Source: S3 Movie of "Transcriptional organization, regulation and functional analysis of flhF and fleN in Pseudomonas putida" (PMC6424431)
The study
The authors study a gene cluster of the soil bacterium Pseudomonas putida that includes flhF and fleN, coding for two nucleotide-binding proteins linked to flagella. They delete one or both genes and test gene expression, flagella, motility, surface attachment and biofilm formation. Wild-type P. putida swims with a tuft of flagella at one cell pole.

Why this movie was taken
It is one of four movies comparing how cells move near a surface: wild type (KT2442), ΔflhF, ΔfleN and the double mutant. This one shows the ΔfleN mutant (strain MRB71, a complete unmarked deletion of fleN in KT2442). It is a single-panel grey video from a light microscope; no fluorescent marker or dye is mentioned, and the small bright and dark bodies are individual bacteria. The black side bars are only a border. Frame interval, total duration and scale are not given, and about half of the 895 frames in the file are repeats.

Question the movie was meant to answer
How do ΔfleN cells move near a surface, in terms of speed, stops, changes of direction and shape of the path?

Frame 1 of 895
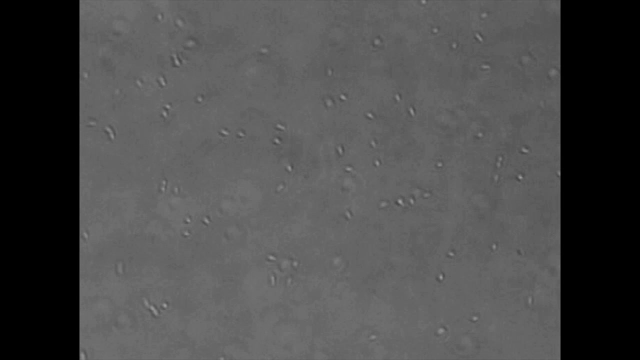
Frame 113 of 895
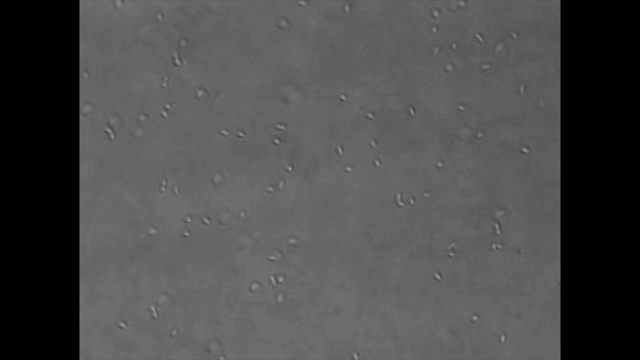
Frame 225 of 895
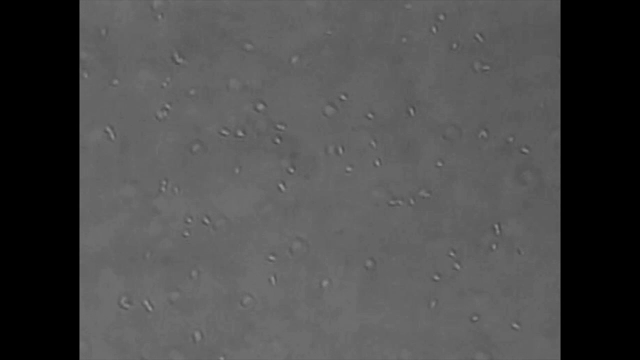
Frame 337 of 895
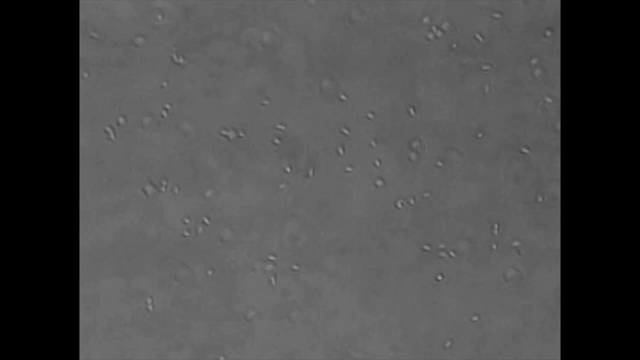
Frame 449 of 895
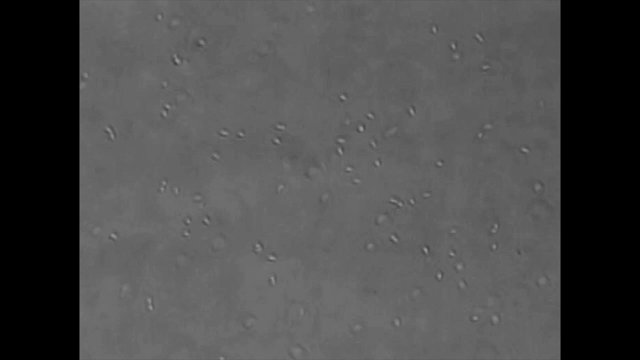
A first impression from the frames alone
ΔfleN swimmers bend both ways about equally, whereas double-mutant arcs are reported as mostly one-sided. The summary counted 28 curved runs in each sense. In wild-type P. putida, pushing and pulling runs are reported to curve oppositely near a wall, with pullers less common. Balanced curvature could mean frequent pulling in ΔfleN, or a mixture of cells at different depths or near different walls. If the double mutant is truly one-sided, flhF would be needed for the balanced pattern. The movies are not known to be matched in depth.

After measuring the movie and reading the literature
Balanced bending probably comes from mixing swimming depths
In one movie of bacteria lacking fleN, curved paths bend left and right almost equally when all are pooled, but 19 of 22 curved paths by the sharpest-focused cells bend clockwise, as the authors describe, so the balance is probably a mixture of depths rather than a special way of swimming.

Two things could not be tested: how high each cell swam and whether its flagella pushed or pulled. The movies show neither, and the Methods give no focus height for them. Depth and swimming mode below are inferences.

Near a coverslip, wild-type Pseudomonas putida pushed by its flagella turns right, cells pulled turn left, and wrapped cells show no bias (PMC5711944). Equal bending in cells lacking fleN could thus suggest frequent pulling, which was the first reader's idea.

The pooled balance is roughly there. In the fleN movie 54 of 92 curved runs are clockwise, not distinguishable from half. The same method finds 172 of 217 in the double mutant, and mirrored or reversed tracks swap the counts. The two movies differ (p=4e-4).

The balance depends on which cells are counted. Of the sharpest fleN-mutant runs 19 of 22 are clockwise, against 35 of 70 for the rest. Merging runs that may belong to one cell leaves 17 clockwise of 19 putative cells. Sharp cells are not merely tracked better: path jitter is the same in both classes, and among low-jitter runs the split is 7:1 against 22:18. In the double mutant 115 of 122 in-focus runs are clockwise, against 57 of 95. The likely reading is that cells near the wall mostly push and circle clockwise, while cells at other depths, plus tracking errors, dilute the bias.

Several results weaken this. I chose the sharpness measure after looking. Ranking by contrast gives only 16:10 in the top fifth, and in the double mutant the sharpness ratio does not show the trend. Among 22 strictly smooth arcs in the fleN movie, a looser focus class shows no effect (8:6 against 6:2), though the sharpest third is 7:0. Sharp clockwise runs are concentrated in the second half, 15:1 against 4:2, for reasons unknown. I put the depth explanation at about 65%.

A real excess of counterclockwise swimming over the double mutant is not excluded: it is clear at moderate focus (8:6 against 54:2) but weak at the sharpest (19:4 against 115:7, p=0.07). With one unmatched movie per strain, a role for flhF cannot be drawn. A reversal test favoured it but rested on many mis-links. Wild type and the flhF mutant had too few curved runs.

The source paper already reports clockwise bending, stronger in the double mutant, and infers pushing; S2 Fig gives five tracks per strain without counts. What remains new is a counting caveat, of low interest.

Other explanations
1) Frequent pulling by ΔfleN cells near the wall (about 15% as a contributor, about 5% as the main cause). For: some tracked CCW arcs remain (e.g. frames 821-847); moderate-focus smooth arcs 8:6 vs 54:2 in S4, p=5e-4. Against: only 3 of 22 sharpest curved runs are CCW; top-fifth 19:4 vs S4 115:7, p=0.07. Required test, flagellar labelling, cannot be run. 2) Tracking errors as the main cause of balance (about 20%; likely a contributor). For: several CCW runs are corners or cell swaps and counts vary with link radius. Against: jitter does not differ with sharpness, and low-jitter blurred runs are still 22:18. 3) Opposite walls (about 5%). Against: blurred cells are near even, not clearly CCW. 4) A few sharp, circling cells create the CW excess (about 5%). For: second-half concentration and 12:3 outside one region. Against: 17 of 19 putative cells after merging. 5) flhF needed for balance: cannot be tested from one unmatched movie per strain with different image contrast.

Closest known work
Nearest for the strain: PMC6424431 (opened), same movies; same CW tendency in ΔfleN and stronger in the double mutant; differs in having no counts or focus split. Nearest for the mechanism: PMC5711944 (opened passages), wild-type P. putida near a coverslip with labelled flagella; pushers right, pullers left and rare, wrapped unbiased; no fleN mutant. PMC9765564 (opened passages), push, pull and wrapped modes in stator mutants; no fleN or curvature passage returned. PMC7834020 and PMC5155295 (search openings only, not opened): wall curvature used to read rotation in H. pylori, and curvature classes in P. aeruginosa. What is left as new is only the count and its dependence on focus in one movie, a methods caveat.

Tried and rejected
Reversal test of push-pull: curvature sense flips in 6 of 12 scorable pairs in S3 and 5 of 36 in S4, p=0.02. This favours the first reader, but overlays of the 12 S3 pairs show many crossings and mis-links, so it was not used; the S4 pairs were not viewed. Strict smooth arcs: only 22 in S3, 14:8, no dependence on the looser focus class. Track-quality confound: not found. Stage focus drift: static-cell sharpness is flat, 2.17-2.33, so it does not explain the second-half excess, which stays unexplained. Coherent flow: mean step about -0.3 px/frame against runs of 6.8 px/frame, small.

